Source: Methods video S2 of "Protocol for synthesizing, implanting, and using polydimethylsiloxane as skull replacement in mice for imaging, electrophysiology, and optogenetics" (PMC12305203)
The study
The authors describe how to replace part of the mouse skull with a soft, transparent silicone (PDMS) window over the cortex, and how to use it for wide-field and two-photon imaging, virus injection, electrophysiology and optogenetics.

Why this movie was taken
It is an example two-photon recording through the window in a mouse at rest, with no stimulus described. The mice (Rasgrf2-dCre x Ai148D) express the calcium indicator GCaMP6f in excitatory neurons; it brightens when calcium rises. Single greyscale panel, no clock or scale bar. The related figure recording used 920 nm excitation, a 16x 0.8 NA objective, 7.7 frames per second and a field about 974 µm wide; the same settings are likely but not stated for this movie. Playback speed, exact cortical area, depth and time since surgery are not stated. Some file frames are repeats, and a small arrow that appears to be a screen cursor can be seen.

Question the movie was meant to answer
What calcium signals, if any, can be seen through the window in a resting mouse, and how are they distributed across the field and over time?

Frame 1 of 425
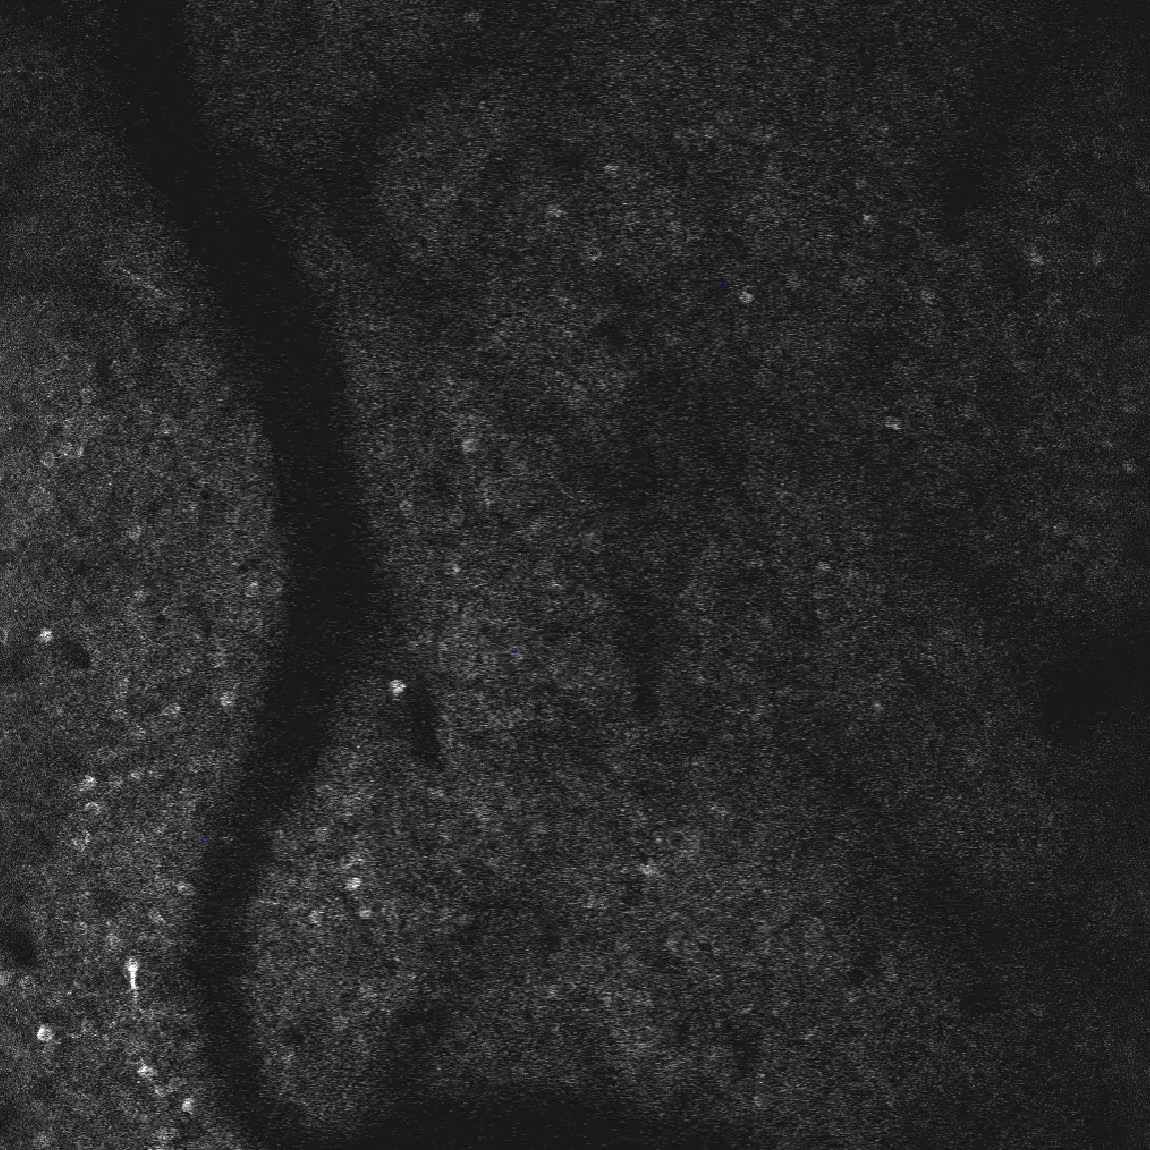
The excitatory neurons of a resting mouse's cortex are being filmed through a silicone window. In Rasgrf2-dCre mice these are mainly, though not exclusively, layer 2/3 cells [PMC11469677], which fire sparsely. When such a cell spikes, voltage-gated channels admit calcium, and GCaMP6f brightens within tens to hundreds of milliseconds, then fades over several hundred more. A visible transient mostly reports several spikes close together: in layer 2/3 pyramidal cells imaged with GCaMP6 over wide fields, fewer than about 10% of single spikes were detected [PMC8060029], so a dim cell need not be silent. With no stimulus described, the movie probes spontaneous activity driven by local recurrent, long-range and arousal-related inputs.

At this moment, most neurons are dim against a diffuse glow, probably from fine dendrites and axons plus out-of-focus cells. A few dozen somata stand out, some as rings because GCaMP6f is largely excluded from the nucleus. The brightest lie mainly on one side of a large branching vessel, including a cell whose soma continues into a thick process, probably its proximal dendrite. The vessel is dark because blood carries no indicator and, if it lies above this plane, absorbs and scatters light. One frame cannot separate firing from high expression or calcium-overloaded cells, and the dimmer far side may reflect depth, window tilt or vascular shadowing rather than quieter neurons.

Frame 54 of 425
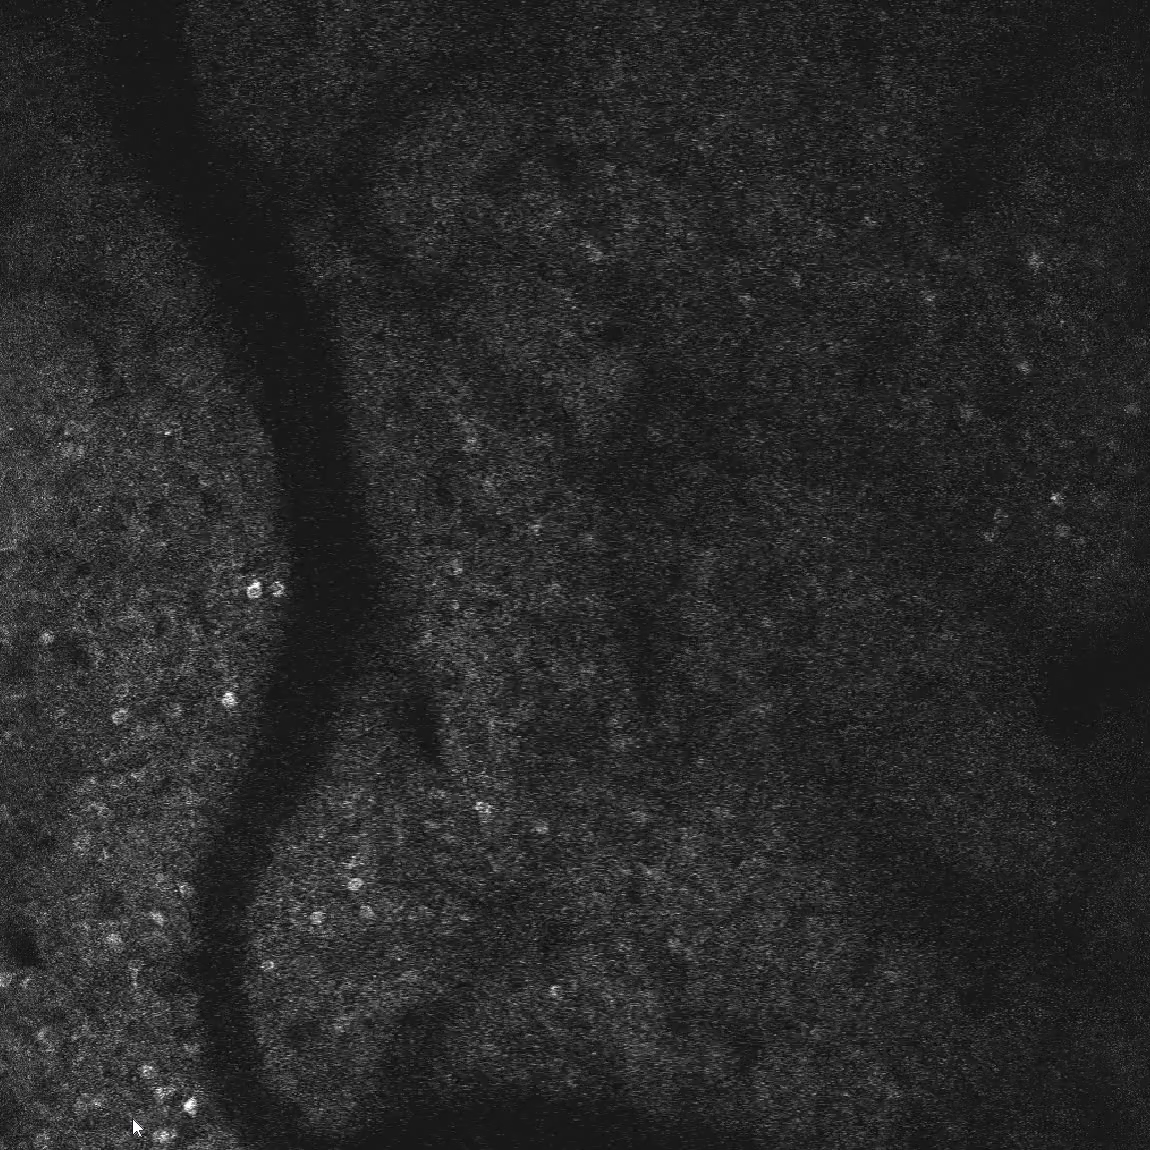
Individual pyramidal cells are firing at their own times, which answers much of the first frame's ambiguity. The cell bordering the large vessel brightens, sinks back, then brightens again and stays high before fading. A neuron across the vessel lights up only around that second episode and is dim again now, while two adjacent cells beside the vessel brighten late, their nuclei still dark. Their neighbours and the vessel outline hold steady, so tissue movement is an unlikely cause. The prolonged bright states probably reflect bursts or repeated spikes whose calcium summates before pumps and exchangers clear it, though clipped brightness hides their true size.

The soma with the thick process has dimmed, so its initial brightness was at least partly transient. A few cells stay moderately bright throughout, perhaps from higher expression or resting calcium. Neurons on the dimmer far side flash too, so that region is not silent. The overlapping episodes could be shared input or chance; no field-wide synchronous event appears.

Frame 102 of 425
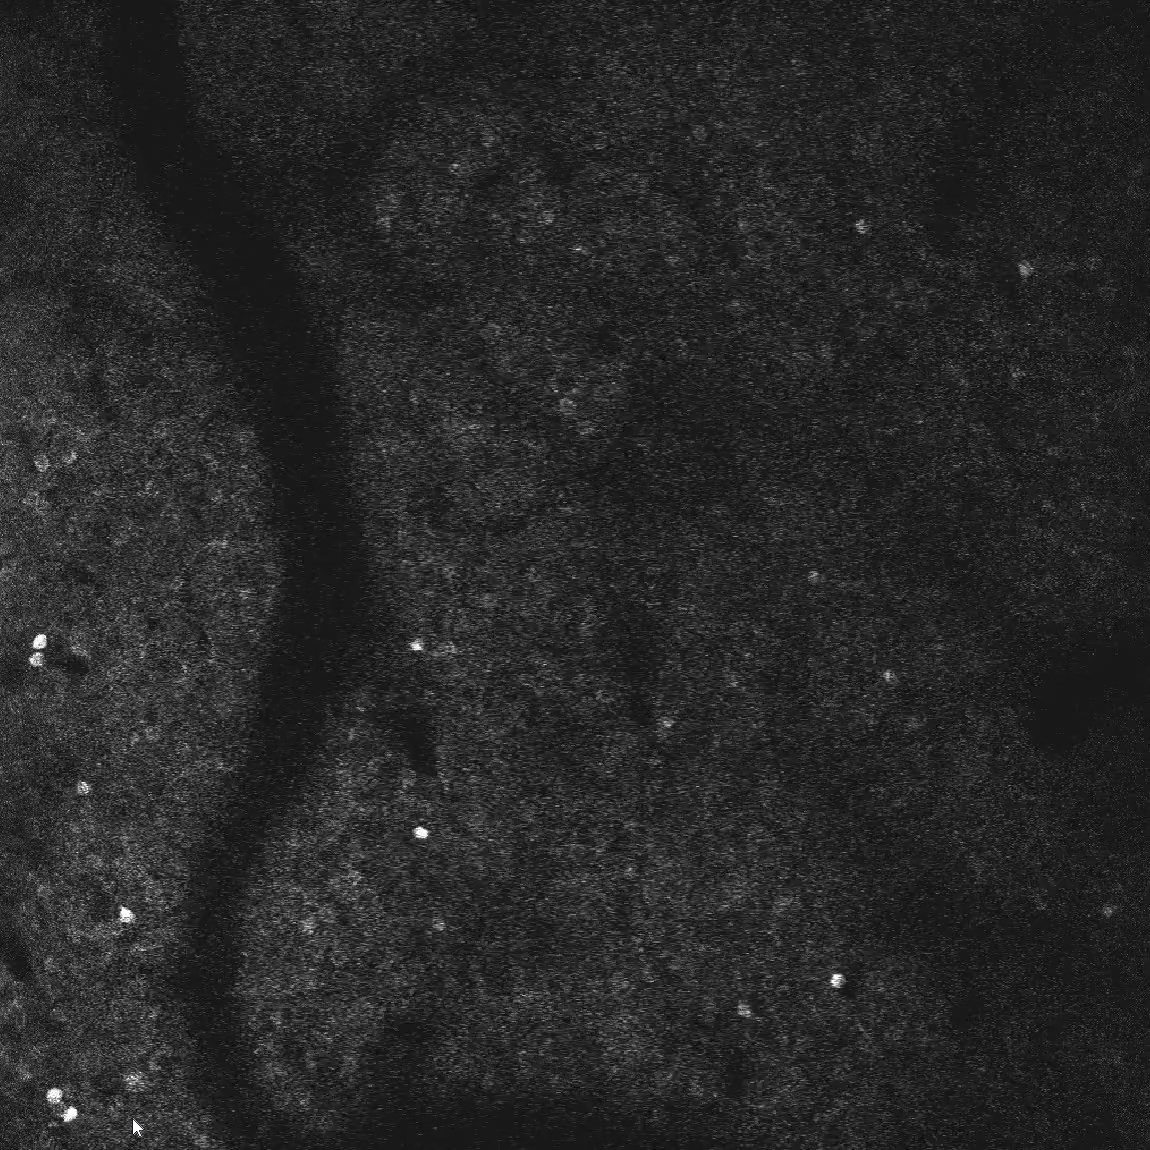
Neighbouring pyramidal cells keep firing on separate schedules until the tissue itself moves. Just across the large vessel, one soma brightens and fades, the cell beside it flares with several radiating processes as the first is fading, then the first fires two further bouts, one of them also showing short processes. These are probably dendrites loaded by bursts. Cells this close can share much of their input, so the staggering suggests that each spikes on its own balance of excitation and inhibition, though two cells are weak evidence. The adjacent pair beside the vessel also separates: one fades early and later flares alone, while the other peaks in between.

The latest change mixes activity with movement. The vessels and recognisable cells shift together, and several steadily visible somata vanish at once, so the brain probably also moved in depth, perhaps as the mouse moved or shifted posture. Two cells just across the vessel, already lit before the shift, remain visible at the matching displaced position, which supports real activity there. Other newly bright somata, including the pair near the small dark vessel, could be firing, newly in focus, or both, so this is not clear evidence of a synchronous event.

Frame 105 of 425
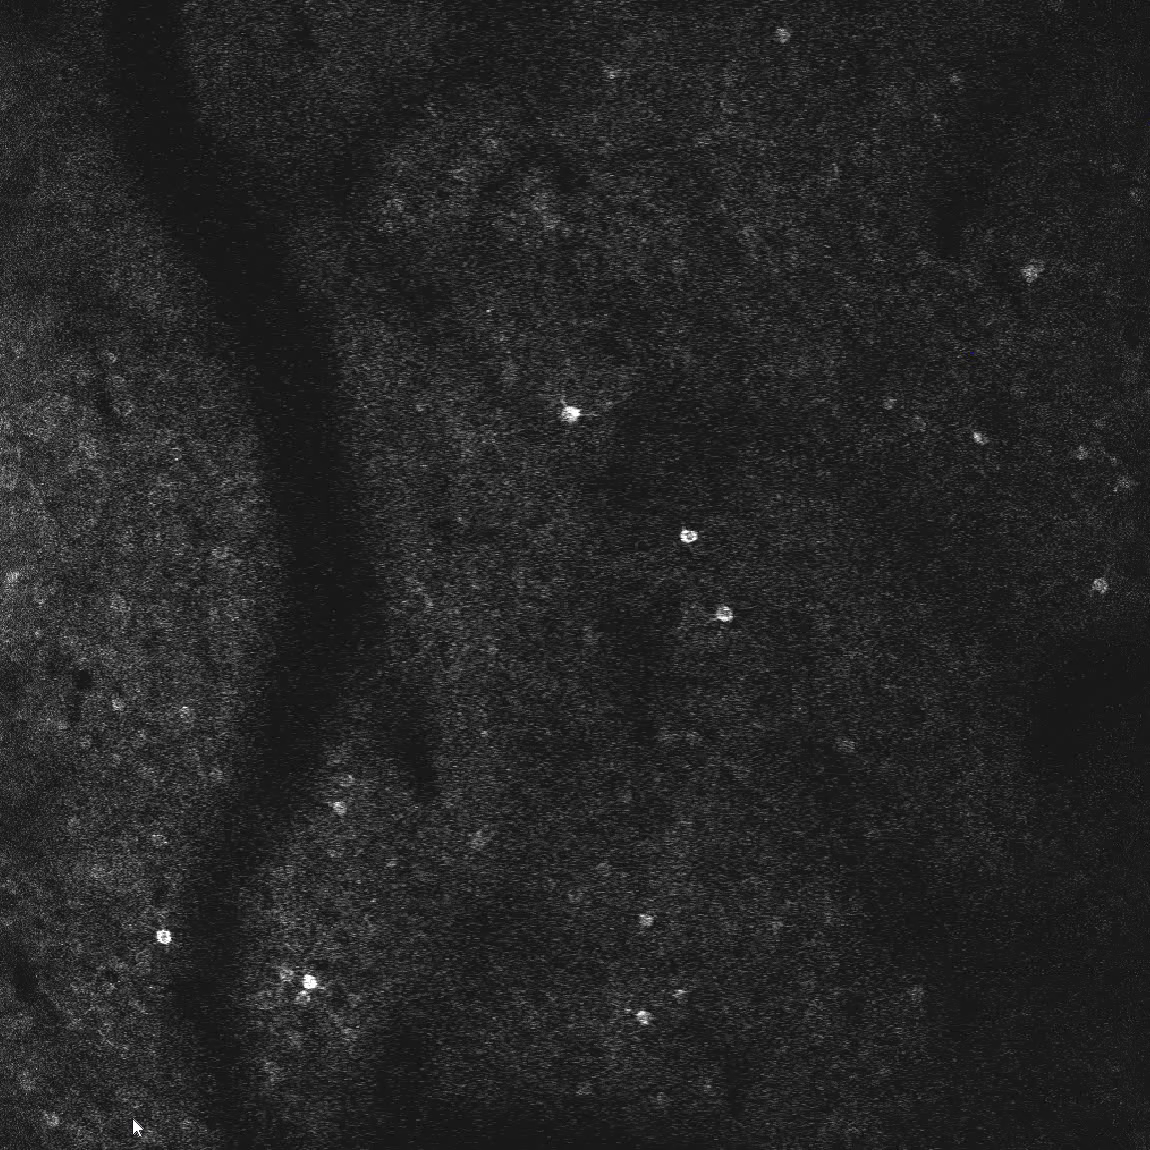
The imaging plane is now passing through different sets of pyramidal cells, so most of the turnover in bright somata probably reflects a change in depth rather than firing. Nearly all the bright cells, including the pair beside the small vessel, disappear together, and a second set is largely replaced by a third. Separate spike trains and calcium clearance would not explain such coordinated replacement. The small vessel also changes its cross-section, and the side branch near the large vessel lengthens, while the large vessel shifts only slightly sideways. Since layer 2/3 somata are roughly 10 to 15 µm across, a comparably small axial displacement could swap the visible population. Brain movement or deliberate refocusing could cause it.

One soma across the large vessel brightens progressively at nearly the same place, with fine processes, probably dendrites, now visible. It may be firing, but better centring in focus could produce the same change. These frames therefore cannot establish a population-wide calcium event.

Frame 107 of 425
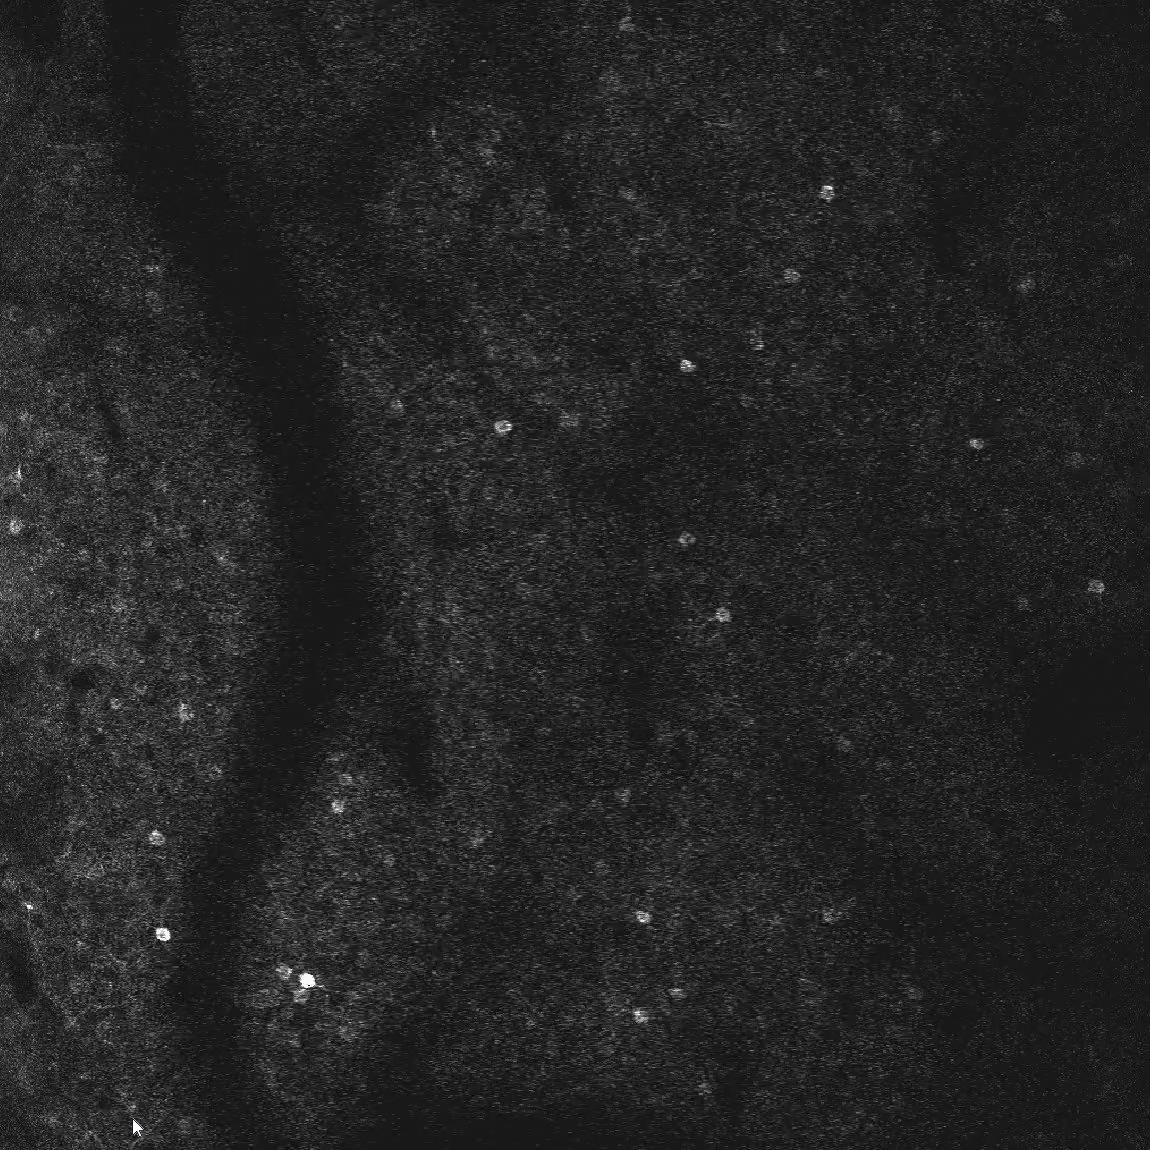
The pyramidal population in view is still being exchanged, but less completely than before, so the tissue is probably still moving in depth, more slowly or unevenly. Many somata persist with only a slight sideways shift, including the bright pair flanking the lower part of the large vessel. In the tissue between the vessels, however, the soma whose fine processes had come into view fades to a faint trace, while several previously unseen somata appear around it, some with dark nuclei.

This loss makes refocusing a more likely explanation for that cell's earlier brightening, although GCaMP6f decay could contribute. The uneven turnover could come from the cortex tilting or deforming, or from movement during a line-by-line scan, in which different parts of a frame are sampled at different moments.

The tissue is now farthest from its resting position, displaced within the plane by roughly a soma's width (about 15 µm if the field is 974 µm wide). The persistently bright cells may hold high calcium, but lasting through this step may only mean that the plane still cuts them. The new somata cannot be counted as newly active.

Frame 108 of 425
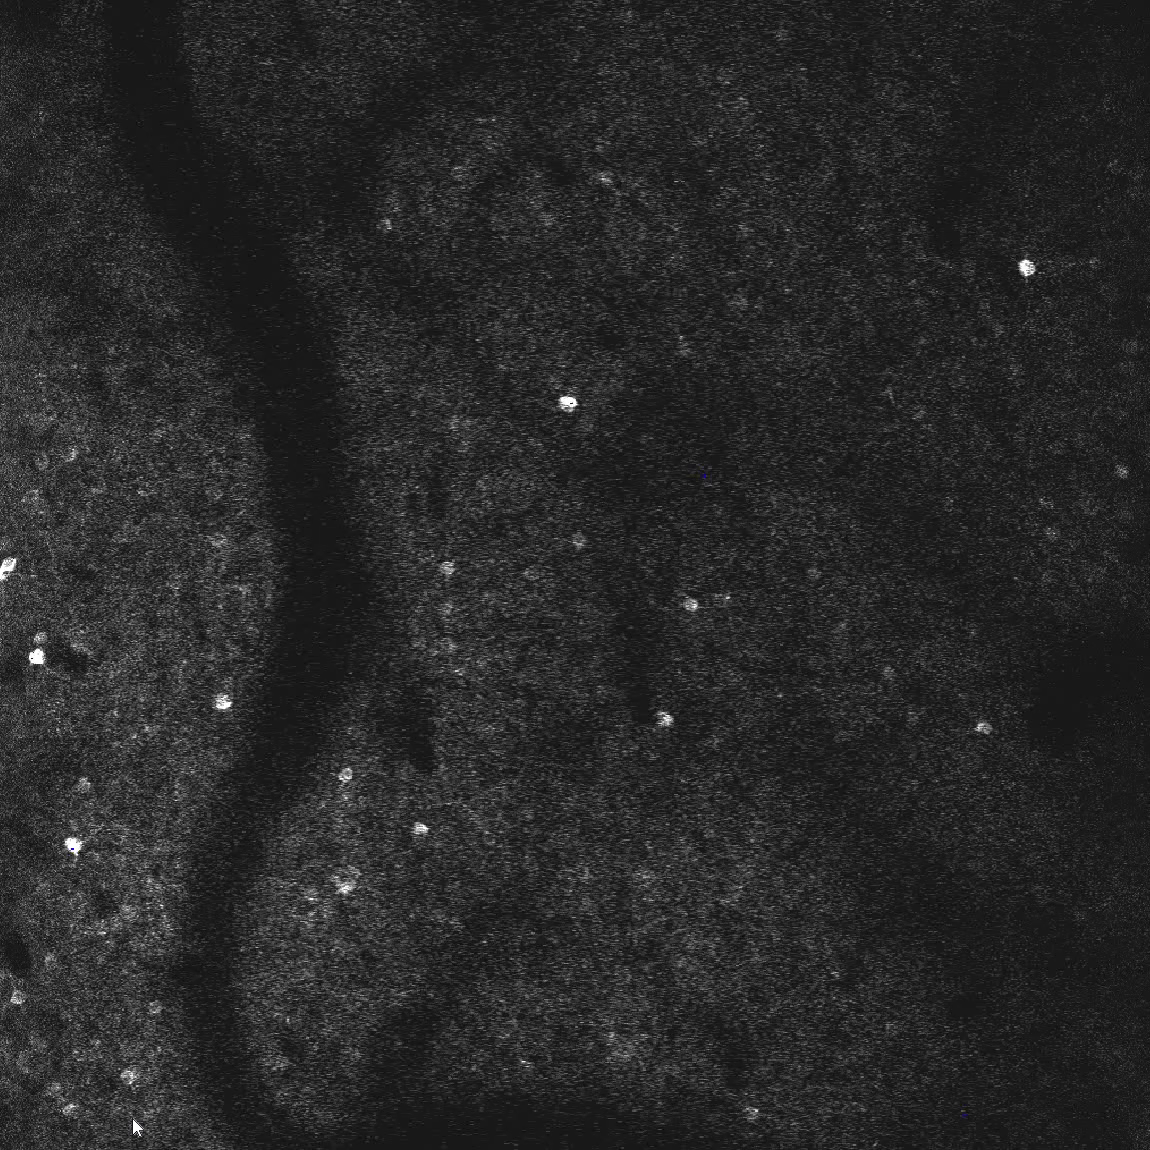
The cortex makes another jump relative to the imaging plane, and almost the whole set of visible pyramidal cells is exchanged at once. Both bright somata flanking the lower part of the large vessel disappear, while different somata appear on both sides of it, some with dark nuclei. The small vessels beside the large one change their cross-sections and branches near it look sharper, as expected if the plane cuts the tissue at a new depth. GCaMP6f decay would not normally erase such bright cells within one frame, let alone together.

The jump is mostly a return. The tissue slides back more than half of its displacement, the view again resembles the one at the start of the excursion, and a bright soma with a dimmer neighbour again borders the small vessel. Between the vessels, the soma that was saturated with fine processes and then almost disappeared is bright again, without those processes. Going from bright to faint to bright over three successive distinct frames fits a plane passing through the cell better than separate spike bursts. The brightest newcomers may well be recently active, but when they fired cannot be told.

